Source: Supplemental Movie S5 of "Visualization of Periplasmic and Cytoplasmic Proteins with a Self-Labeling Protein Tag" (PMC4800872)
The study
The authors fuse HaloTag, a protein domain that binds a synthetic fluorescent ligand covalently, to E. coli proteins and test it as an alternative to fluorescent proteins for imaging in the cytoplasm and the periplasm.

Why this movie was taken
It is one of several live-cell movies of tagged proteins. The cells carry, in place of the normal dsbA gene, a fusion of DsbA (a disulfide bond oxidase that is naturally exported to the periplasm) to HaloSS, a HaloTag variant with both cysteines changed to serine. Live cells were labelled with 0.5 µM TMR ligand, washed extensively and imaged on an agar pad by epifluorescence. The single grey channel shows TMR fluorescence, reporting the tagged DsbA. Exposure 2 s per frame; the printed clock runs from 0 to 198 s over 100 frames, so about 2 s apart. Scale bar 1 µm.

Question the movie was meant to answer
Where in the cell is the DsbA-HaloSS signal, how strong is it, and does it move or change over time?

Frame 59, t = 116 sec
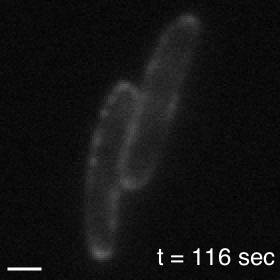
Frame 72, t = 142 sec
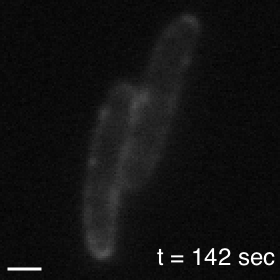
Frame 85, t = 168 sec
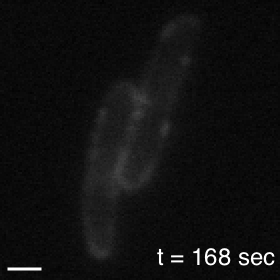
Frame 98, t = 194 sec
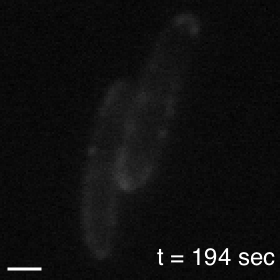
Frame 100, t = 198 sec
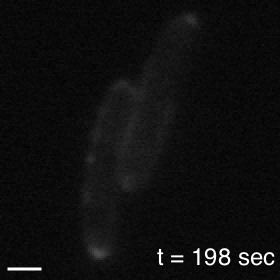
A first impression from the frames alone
A patch can be followed along the envelope into a pole. Seen: brightness moves down the seam at 146 to 164 s and ends as an arc round that pole at 166 s, about 1.7 µm in 14 s from 152 s. Inference: the carrier moves far more slowly than a soluble periplasmic protein should and at a rate suited to a membrane-held molecule or complex. An uncleaved signal peptide tethering the fusion to the inner membrane is one candidate. A single run cannot distinguish diffusion from directed motion, and several blinking molecules could mimic it.

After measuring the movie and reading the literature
A slow fluorescent patch creeps along the envelope
In one event in one movie, a compact patch of labelled DsbA creeps about half a micrometre in ten seconds along the border between two E. coli cells, too slowly for a freely dissolved protein, but its reported arrival at the cell pole is not supported and what holds it back was not tested.

Tests that could not be run come first. Telling one slow object from several emitters in turn needs sparse labelling and faster frames; naming the carrier needs a precursor blot and fractionation. Neither exists here, and one claim failed: the patch cannot be shown to reach the pole.

DsbA is thought of as a soluble periplasmic enzyme. As the dye bleaches in this movie of DsbA-HaloSS, bright patches stand out along the cell outline. The first reader followed one down the seam between two cells and round a pole.

Part of that holds. The kymograph shows a diagonal streak. From 152 to 162 s a compact patch moves from 1.06 to 1.52 µm, with one backward step. Drift is small. For these six frames the best path exceeds the family-wise shuffled 95% level at all three step limits (p 0.002-0.012), and no window on the other three contours does. The test finds only about half of injected tracks and missed a spot visible on the right wall, so slow tracks elsewhere are not excluded. The count is one episode in one movie.

The ends fail. Before 152 s there are several streaks. At 166 s the pole arc carries about 24 units against about 14 in the patch, and the pole was lit at 148 and 160 s already. The patch's own light is uneven.

Slowness is supported. The patch is 0.36-0.55 µm wide in the five frames of 77-82 that could be fitted, whereas an illustrative 3 µm²/s would smear it over nearly 3 µm. Steps give D of about 0.01 µm²/s, or 0.03 with the doubtful jump. Whole-cell fluctuations persist over 2 s (0.36-0.39), although the seam in frames 31-60 does not. Directed motion is not shown.

A lone uncleaved signal peptide is disfavoured: a one-helix membrane protein has D about 0.4 µm²/s, its foci 0.05-0.40. The slow end overlaps, so it is not excluded. I infer a small cluster or complex; cause is untested. The authors found HaloTag not truly monomeric with ClpP, which makes a tag effect plausible, not demonstrated for DsbA.

The paper already says dim DsbA foci move and cites this movie. Figures 1-4 and the supplement give no rate. The nearest outside work opened, PMC4276291, describes mobile membrane foci, mostly faster. What remains new is a rate and a chance test for a single patch. S1 and S2 cannot repeat it. Interest is low.

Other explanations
1. Different molecules switching on or moving in in sequence. About 30% for frames 77-82, and the likelier account of the last leg to the pole. Shuffling rejects independent frames, not a chance hand-over between a few slow or near-static emitters; the deciding test, sparse labelling with faster frames, cannot be run here. Uneven patch intensities favour it.
2. A single fusion tethered by an uncleaved signal peptide. About 7%. A one-helix inner-membrane protein diffuses at about 0.4 µm²/s by FRAP, its foci at 0.05-0.40, which would blur to more than the patch width at most of that range; the slow end (0.05) overlaps it, so this is disfavoured, not excluded. A ~2 kDa leader could hardly be resolved in Fig. 3 (my judgement). Precursor blot and fractionation are missing.
3. Adsorbed dye or another labelled protein. About 5%. Dark negative control and one dominant TMR band.
4. Freely soluble fusion, drift, focus or display artefact. About 3%. Opposed by patch width and small drift. A brief flash within an exposure could also look compact.
Directed transport: not shown (p 0.35 or 0.07).

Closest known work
PMC4800872 (source, opened): nearest. Same movie, moving dim foci reported in words. New here is only a rate and a chance test for one episode.
PMC4276291 (opened): mobile GFP foci of a one-helix inner-membrane protein in E. coli, D 0.05-0.40 µm²/s, 30-70 molecules per focus; TatA-GFP 0.13. Same: mobile compact envelope foci. Differs: membrane protein, mostly faster, video rate, many tracks.
PMC5147803 (opened): TonB and FepA confined to about 0.27 and 0.18 µm radius. Same: restricted motion in the envelope. Differs: confined, other proteins.
PMC11301680 (abstract only): TMR switches often between bright and dark, relevant to rival 1.
PMC3485324 (abstract only): TetA-YFP diffusion.
Nine searches returned no paper on a slow DsbA-Halo population, and no opened paper gave a measured rate for a soluble periplasmic protein; the 3 µm²/s used in simulation is illustrative.

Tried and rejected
Drift or splicing. Independent frames by chance (rejected for frames 77-82; the first 60-shuffle run agreed; an earlier 10-frame test was weaker, z 2.9-3.2 with 2.8 in an unrelated seam window). Continuity from 146 s and into the pole (not upheld). Directed motion. Molecule counting from patch intensity (too scattered). S1 and S2 as rate controls (too short, too dense). Claim that all envelope regions persist: the seam in frames 31-60 does not.

